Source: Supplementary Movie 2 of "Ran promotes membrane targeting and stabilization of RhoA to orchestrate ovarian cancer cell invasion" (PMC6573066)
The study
The authors use siRNA to lower Ran, a small GTPase best known for nucleocytoplasmic transport, in human ovarian cancer cell lines, and test what it does in cell migration and invasion and how it relates to RhoA.

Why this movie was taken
It is the Ran siRNA condition of a random migration assay; Supplementary Movie 1 is the control siRNA condition. TOV-112D cells were transfected with Ran siRNA and grown on collagen-coated plates. The image is a single grayscale transmitted-light panel (it looks like phase contrast) with no fluorescent marker. A 20x objective was used, at 37 °C and 5% CO2. The methods state one image every 5 min for 24 h, starting 48 h after transfection; the file has about 452 distinct frames, more than this would give, so the time per frame is unsure. No clock or scale bar is visible in the first and last frames.

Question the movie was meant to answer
What shapes do Ran siRNA-treated cells take, and how do they spread and move over the recording?

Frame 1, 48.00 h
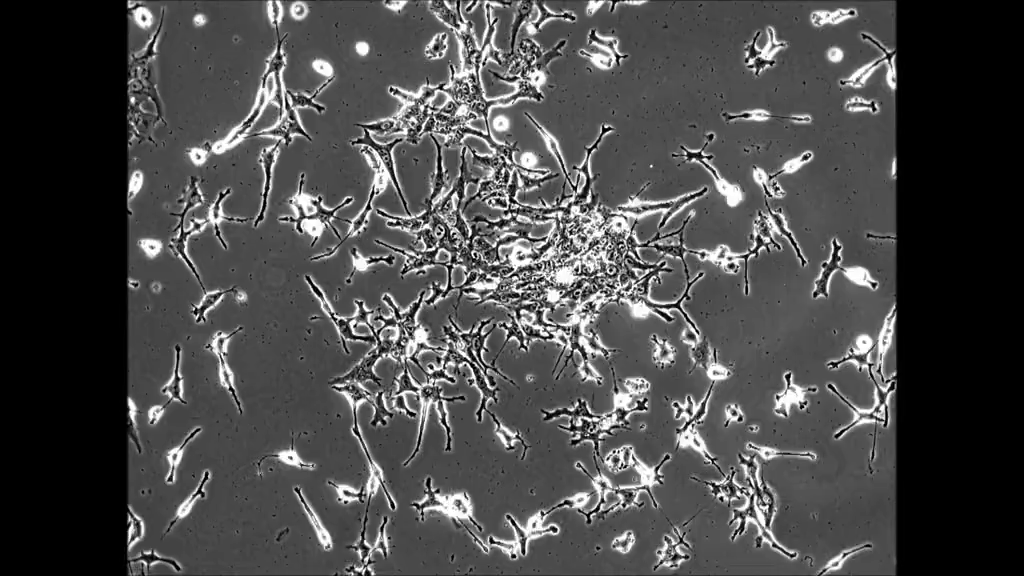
These are TOV-112D ovarian cancer cells on collagen, two days after transfection with Ran siRNA, so Ran protein should by now be depleted, though nothing here reports its level. Ran normally sets the direction of nuclear import and export through its GTP gradient. RhoA, the GTPase it is being tested against, is known in other cells to drive actomyosin contraction through ROCK, which pulls in the cell rear; macrophages lacking RhoA and RhoB cannot retract tails and extensions properly (PMC4848558). A crawling cell must balance that contraction against Rac- and Cdc42-driven actin extension and integrin grip on collagen. The experiment asks how this balance and the resulting migration fare without normal Ran.

The cells already hold strikingly branched or spindly shapes: isolated cells send out several narrow arms, many with knobbed tips, or stretch into bipolar spindles, and few show one broad leading edge. Many remain in a crowded central island with arms radiating from its margin. Cells in the control siRNA movie start mostly short, flat and scattered, with fewer long arms and no such island, so this morphology goes with the siRNA here, although density and image contrast also differ. Such arms probably mean that extension and adhesion outlast retraction, as expected if RhoA contractility is weak. Scattered round, phase-bright cells are weakly attached, dividing or dying; TOV112D cells depleted of Ran by shRNA do round up, detach and become apoptotic (PMC2964620), but one frame cannot say which applies.

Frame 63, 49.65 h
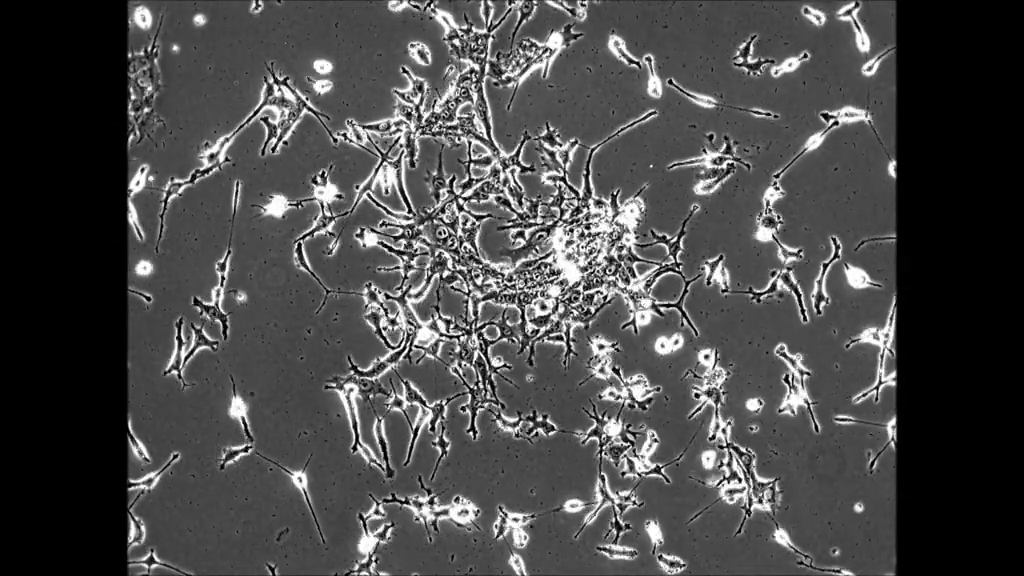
The Ran siRNA-treated cells change shape quickly but travel little, so their branched forms are working shapes rather than a frozen state. Isolated cells grow, bend and withdraw arms within about 15-30 minutes (if the timing holds), and some meet neighbours and form chains. Actin-driven extension is therefore intact, and enough contraction remains to pull some arms in, so any loss of RhoA contractility must be partial or local. Yet the arms yield little net movement: over about 16 minutes, local cell features shift several-fold less than in the control siRNA movie, assuming equal intervals and magnification.

Retraction is uneven. The forked arms on one flank of the island stay anchored throughout, and several cells draw out very thin, long processes from a compact body, probably because adhesions there release slowly. Within the island, cells part and a gap opens progressively, spanned by thin, flattened cell material, perhaps as neighbours pull apart.

Just outside the island, two round cells now touch. They are not sisters: one was already round and free, and the other was a spiky neighbour that withdrew its last arm and rounded up beside it within minutes, as a cell does when adhesion gives way.

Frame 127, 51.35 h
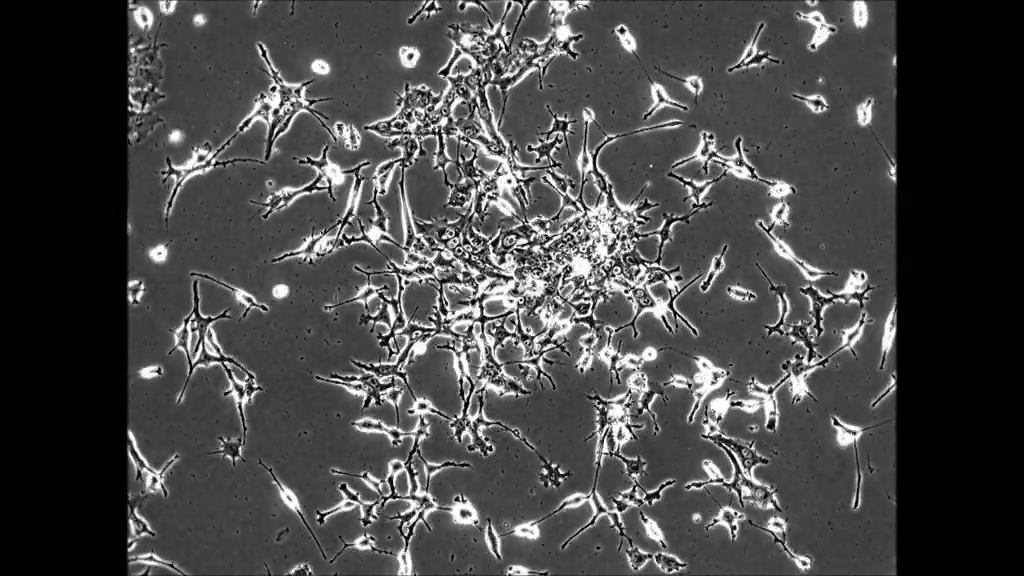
The Ran siRNA-treated cells keep exploring and rewiring their contacts without settling into stable sheets or lasting chains. Beside the island, spindly cells join into a branched network over about an hour, then separate and rearrange, so cell-cell attachments here are short-lived. One bipolar cell below the island slides outward along its own process and then back, suggesting that its two ends compete without either becoming a durable front.

Long arms are not permanently stuck: the parallel processes at the island's lower margin shorten into compact, spiky cells. Some contraction and adhesion release therefore persist, whereas the long curved process on the upper margin stays out throughout, so retraction remains locally uneven.

The gap inside the island refills as neighbouring cells move or spread back in, so it was a temporary parting, not progressive break-up. The touching round pair separates at the very start: one cell stays put, while the newly rounded one shifts by about two cell diameters within a few minutes and comes to rest beside cells nearer the island. A jump that fast, without arms, is drift of a cell that has lost its grip rather than crawling.

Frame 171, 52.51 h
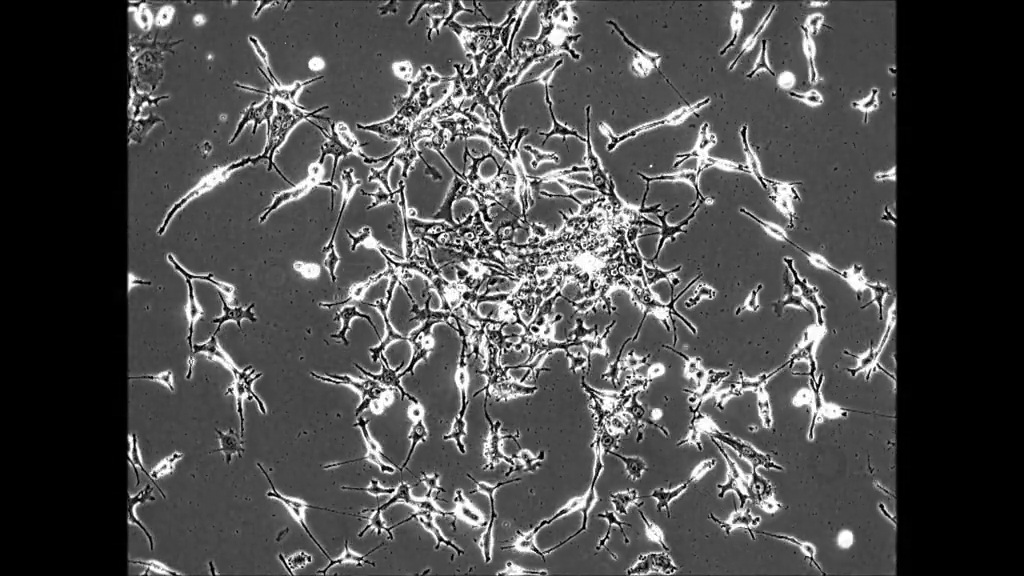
The Ran siRNA-treated cells release even long-lived arms, so uneven retraction looks more like delayed detachment than an inability to contract. To the lower right of the island, a Y-shaped cell keeps its long arm at first, then withdraws it within roughly 10 minutes and rounds up, while its thin opposite thread stays attached. This abrupt switch suggests that adhesions in one arm gave way under tension while those in the other held, presumably with actomyosin supplying the pull. The star-shaped cell at the tip of a process below the island also returns inward.

The long curved process on the upper margin also lets go. It stays stretched while a neighbouring three-armed cell lengthens into a spindle alongside it; then, within about 6 minutes, it parts from the margin and its outer tip shrinks back, and what is left lines up with the inner end of the spindle. Hours of holding thus end in minutes, as expected when tension exceeds a failing adhesion.

Extension continues alongside: on the right flank, spindly cells stretch into a longer chain, and a branched cell reaches the rounded Y-shaped cell. These cells still lack a stable front.

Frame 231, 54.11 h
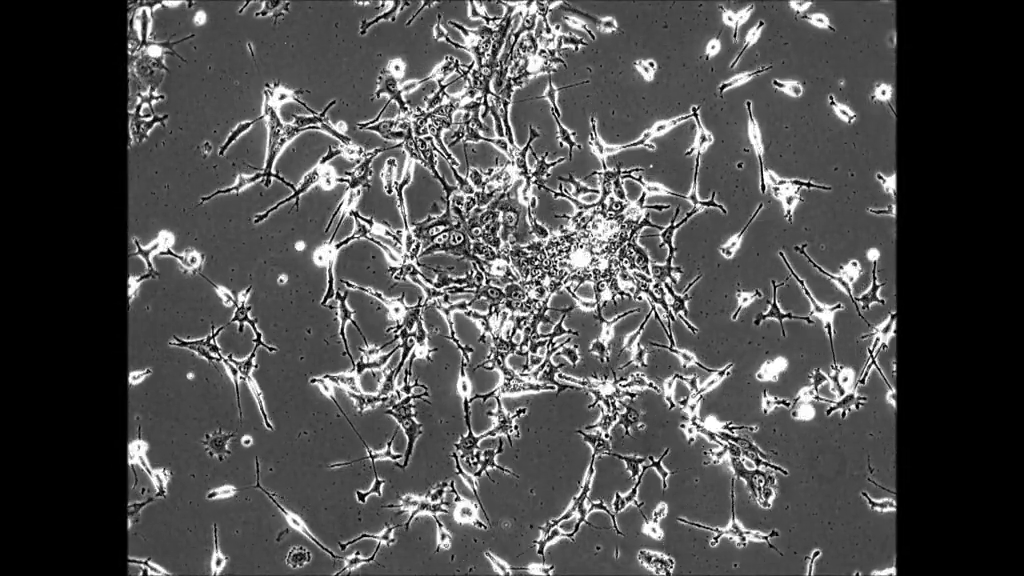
The Ran siRNA-treated cells now break contacts by pulling them into thin strands, and one gains a brief direction of travel. On the right flank, a cell from the spindly chain draws toward an upper neighbour while a fine thread still ties it to the cell it left. Within about an hour it separates and moves inward with a compact body leading a long tail. Some front-rear polarity therefore remains possible, though lasting adhesion at the rear probably keeps the tail stretched.

Nearby, another cell leaves the chain, flattens, then becomes a three-armed star, so arm number is not a fixed cell type. Joining continues too: above, a bipolar spindle links with neighbours into an arch.

A cell that bridged this flank to the lower cluster rounds up, keeping a thin thread for a while, and ends as a bright, lobed body; division, detachment or death all fit. Inside the island, flattened cells with distinct nuclei become clearer, showing that spreading also persists.

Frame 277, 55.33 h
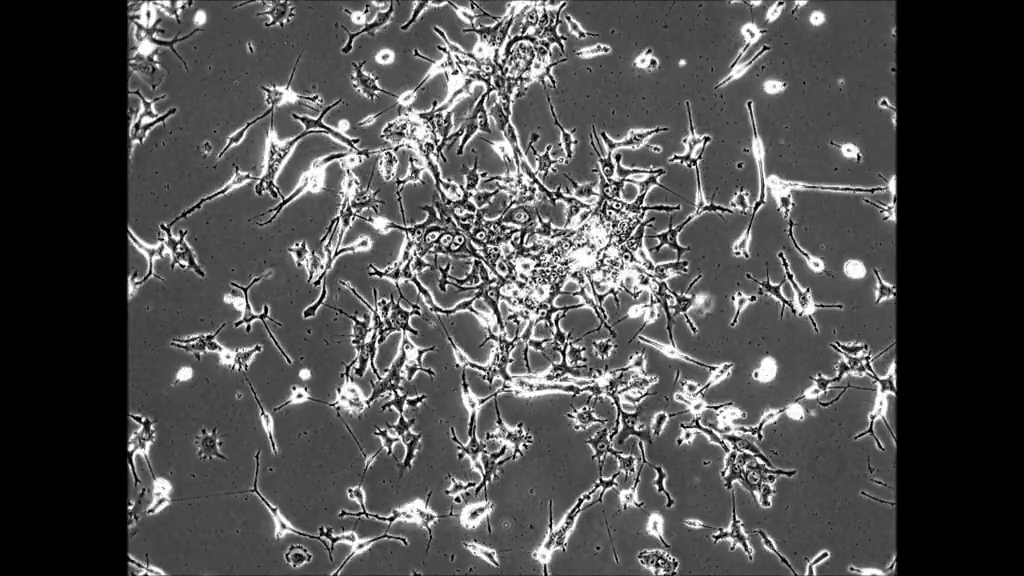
The Ran siRNA-treated cells can still sustain directed arm growth, but without moving the whole cell. On the right flank, one cell roughly doubles the length of a single arm over about an hour, toward a neighbour at the edge of view, while its body stays put. Polarised actin extension is therefore possible; probably the body is held by its other arms or contacts.

Elsewhere, tension still breaks links. The arch above comes apart, and a forked cell nearby loses its long rear thread within roughly 10 minutes. At lower left, a spindle cell moves away from its neighbour, drawing out a hair-thin tether that persists, consistent with incomplete adhesion release. Yet a taut cell bundle along the island's lower margin lasts and thickens, so my "short-lived" contacts were too general.

The bright, lobed body has not respread as two daughters, which weakens normal division; detachment, death or mitotic arrest remain possible, since Ran also supports spindle assembly.

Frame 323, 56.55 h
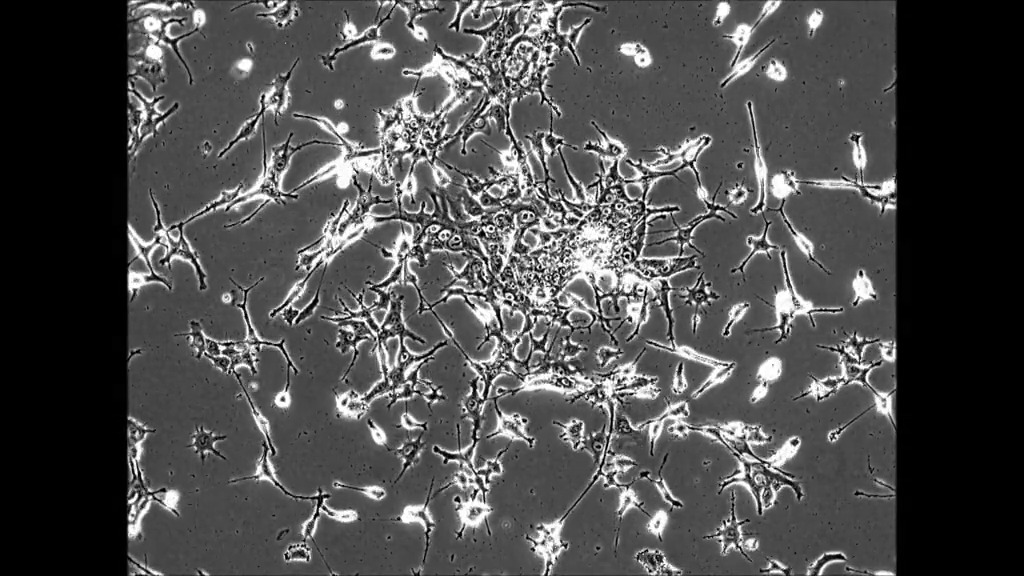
The Ran siRNA-treated cells break a multicellular bridge and pull into separate clusters, so contraction still acts across groups of linked cells. On the right flank, the chain joining the outer cells to the lower cluster parts within roughly 10-15 minutes. The outer cells then gather into spiky, many-armed bodies, presumably because contacts fail under tension and release stored pull.

Nearby, a cell tied to a long spindle moves up towards it, separates and becomes a four-armed star, while another long-tailed cell frees itself as a bipolar spindle. The hair-thin tether at lower left also disappears, so it was slow to release rather than permanent. In contrast, the long single arm stays out beside a rounded body, again suggesting locally persistent adhesion.

A second round cell joins the bright, lobed body from the lower cluster, so their pairing is not division. Inside the island, flattened cells with visible nuclei seem more extensive, a sign that crowded cells can still spread.

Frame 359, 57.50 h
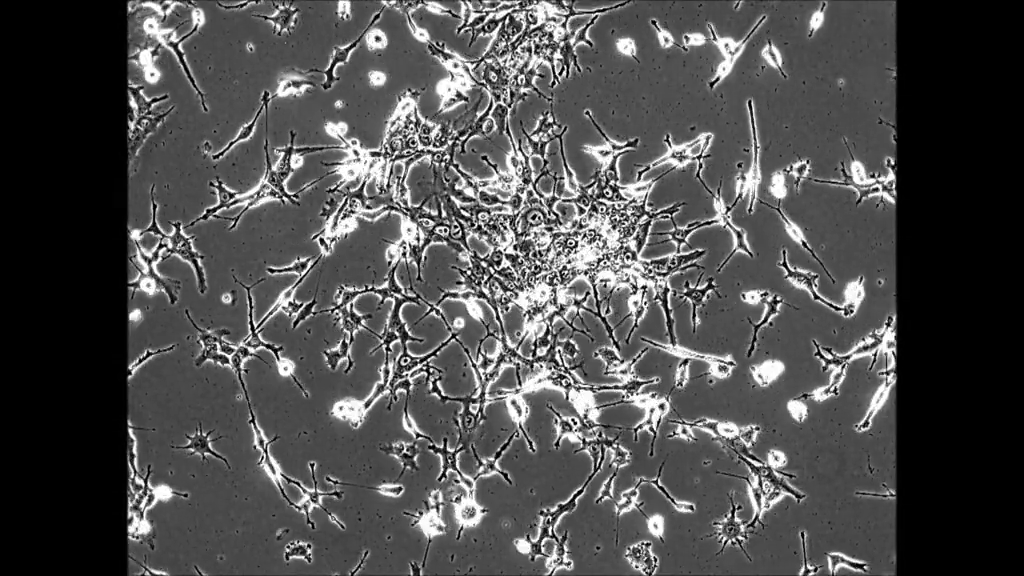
The Ran siRNA-treated cells shuffle contacts on the right flank while weakly attached round cells drift among them. A crowded group there resolves into two spread cells: one draws out as a spindle, while the other keeps its arms throughout and becomes a branched, later elongated, cell. The bright ball among them is a third cell. It sits against and over the branched cell, moves with it for a while, then leaves within a few minutes, exposing the arms underneath. Its quick, armless departure fits a cell with little grip on collagen; death or mitosis is not shown.

The nearby four-armed star briefly touches the spindle's long arm, then shifts to a neighbour closer to the island; the spindle reaches a round cell on its other side. At the island's lower right, one of two spindles meeting in a V pulls into a compact body, leaving a thin thread that stays out while the body contracts, again suggesting delayed rear release.

Below the island, a long, taut process becomes a thicker, curved chain, probably as tension drops and cells move along it. The bright lobed bodies near the lower cluster stay rounded, making loose attachment or death more likely there.

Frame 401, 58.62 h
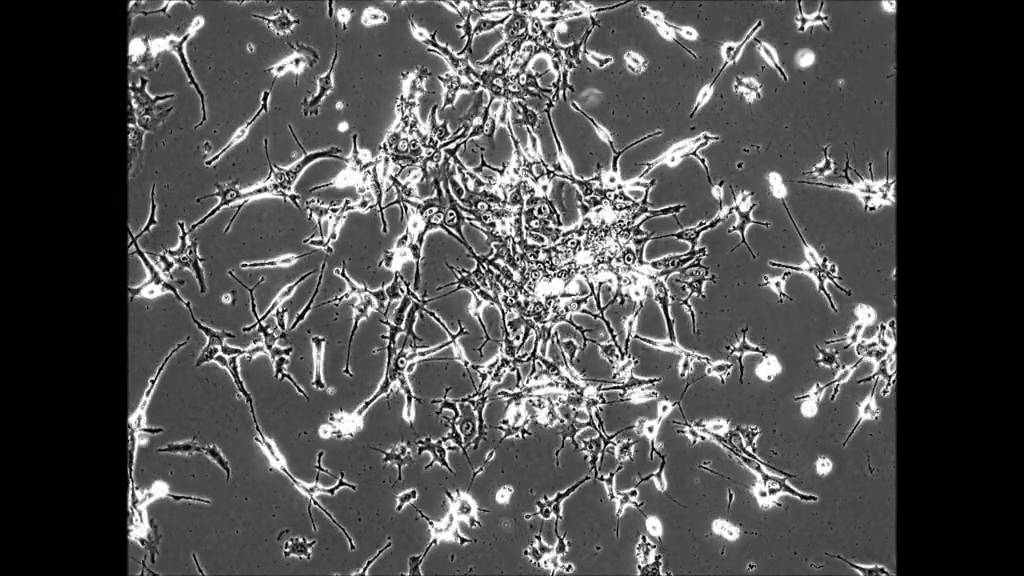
The Ran siRNA-treated cells can still enter mitosis, and one now attempts to divide. At lower right, a many-armed star with a single nucleus-like body loses that nuclear outline, then becomes a bright sphere within a few minutes. The tips of its arms stay in place as fine retraction fibres, as in mitotic rounding in other cells, whereas adhesions slip when interphase cells are detached (PMC10165398). It stays round for roughly 35-40 minutes, then elongates and narrows in the middle into two lobes. The sequence fits spindle assembly followed by anaphase and the start of furrowing, though no chromosome marker shows it; two separate daughters have not yet formed.

On the right flank, a spindle contacts a branched neighbour, then its body slides down to join it over about 45 minutes, while a long rear thread stays tied to a round pair. This is front-directed movement with slow rear release, probably because rear adhesions outlast the contractile pull.

Release can also be fast. A long vertical spindle above shortens into a compact body within about 10 minutes, then respreads with a spiky edge. Closer to the island, two cells separate, their thin link breaks, and both become small stars, so breaking contact is followed by renewed extension in several directions.

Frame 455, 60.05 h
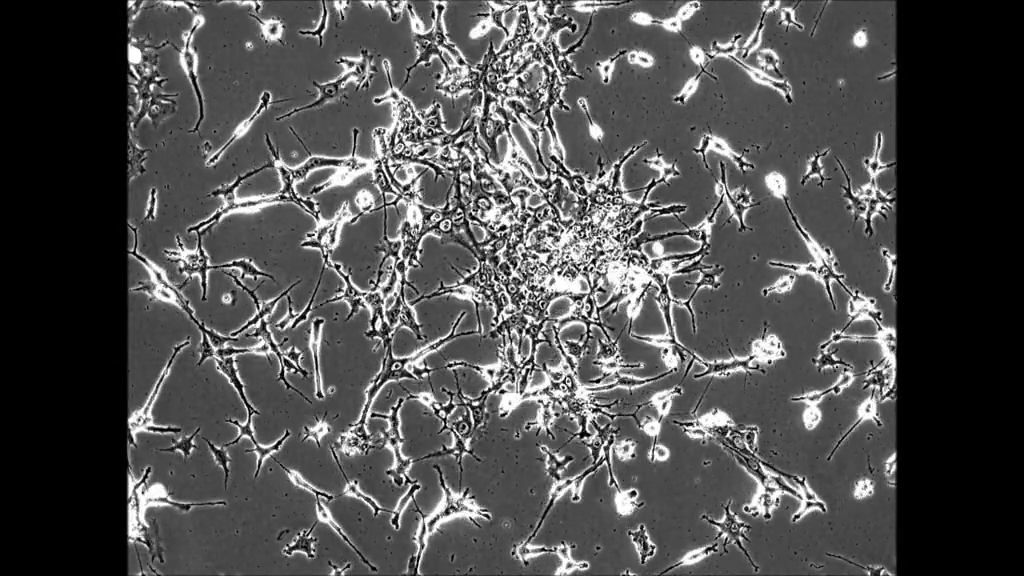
The dividing Ran siRNA-treated cell fails to split. At lower right, the constriction between its two lobes disappears within about 5-10 minutes amid vigorous blebbing, the lobes merge, and two dark nucleus-like bodies appear side by side in one outline. The cell flattens into a blebby disc and spreads over roughly 40 minutes as a star with spikes all around, still carrying two bodies and with no second daughter. This looks like furrow regression leaving a binucleate cell. In human cells RhoA, activated by Ect2 at the midzone, drives the contractile ring (PMC2680334), so weak RhoA activity could explain it; an error in spindle or chromosome separation after Ran loss could too. New arms grow near the old retraction fibres, suggesting that remaining adhesions guide respreading.

On the right flank, the thread to the round pair thickens as cell material spreads along it, so what I read as a trailing rear can refill and is not simply a passive tail. Below, a star leaves the neighbouring lobed body, joins the chain extending from the island, then stretches back to touch that body, which stays rounded and becomes blebby, consistent with possible death.

At lower left, the long taut chain breaks into separate small stars and spindles, probably by contraction once its links failed.

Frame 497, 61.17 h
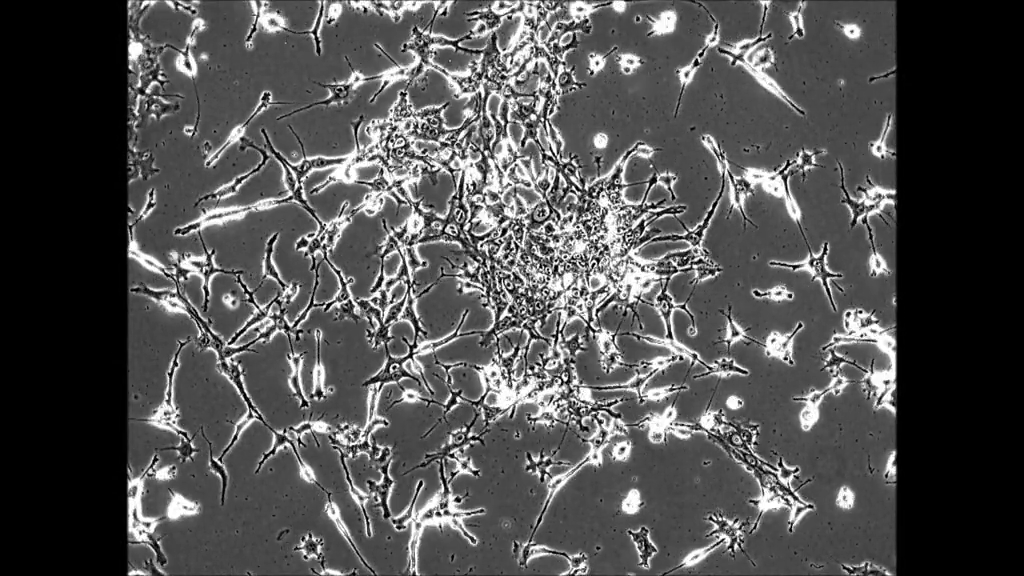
The Ran siRNA-treated cells can reverse direction along an arm they have already laid down. On the right flank, a cell body gathers beside the star, then slides back up the long thread as a bright spindle over about 45 minutes, reaching the round pair's side while a thin strand still ties it to the star. The former rear has become the front, so polarity here is possible but not locked in. The upper end gains anchorage as a neighbouring spindle reaches the round cells, which may favour the switch.

Below, the chain from the island splits into separate cells. The blebby body I linked to possible death now puts out a thick arm and becomes angular, so death looks less likely, although the arm could belong to an overlapping cell.

Above the island's right side, the short cell with a knobbed tail loses it and rounds up. Rounding and respreading therefore continue side by side, with cortical contraction still working in many cells.

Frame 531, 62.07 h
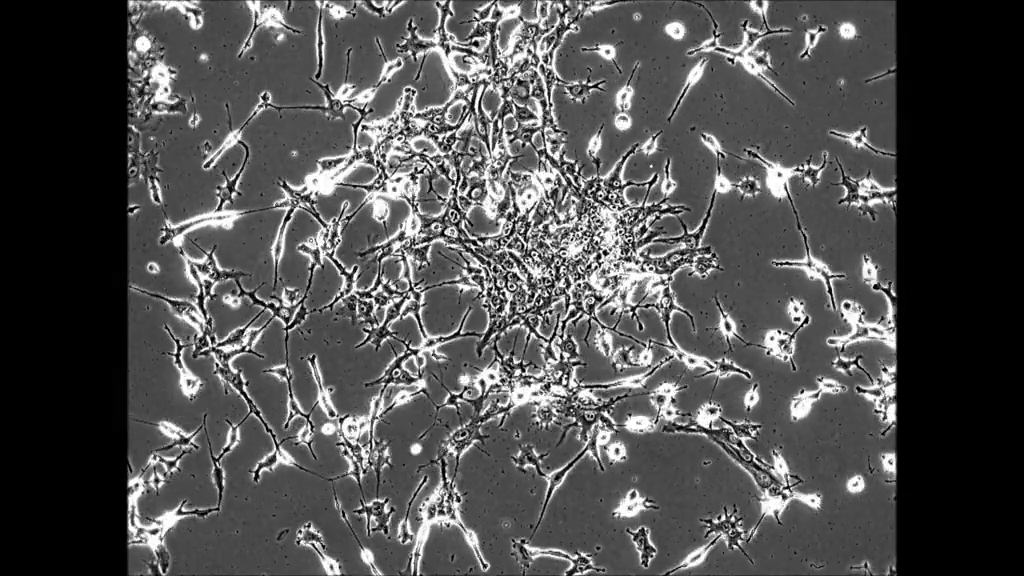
Some Ran siRNA-treated cells complete a recognisable crawling cycle, with the front extending first and the rear releasing later. To the lower left of the island, one of two parallel spindles opens a small fan-shaped foot at its lower end. It holds its upper tip in place for about 20 minutes, then pulls that tip in within roughly 10 minutes and shortens downward. Actin extension, grip on collagen and rear contraction can therefore still be coupled, though the fan is narrow and brief.

Its neighbour instead becomes tied by a thread to the branched cell above. A free curved spindle nearby travels up to join a branch point. Farther out, the long bright spindle shifts its bulk away from the island, so its inner end thins into a strand. That probably reflects a contact that holds while the body moves on. The cells remain able to polarise, but persistent attachments often turn movement into stretching. Control siRNA cells, by contrast, mostly leave their position within half an hour, if intervals match, which fits a loss of productive movement after Ran knockdown.

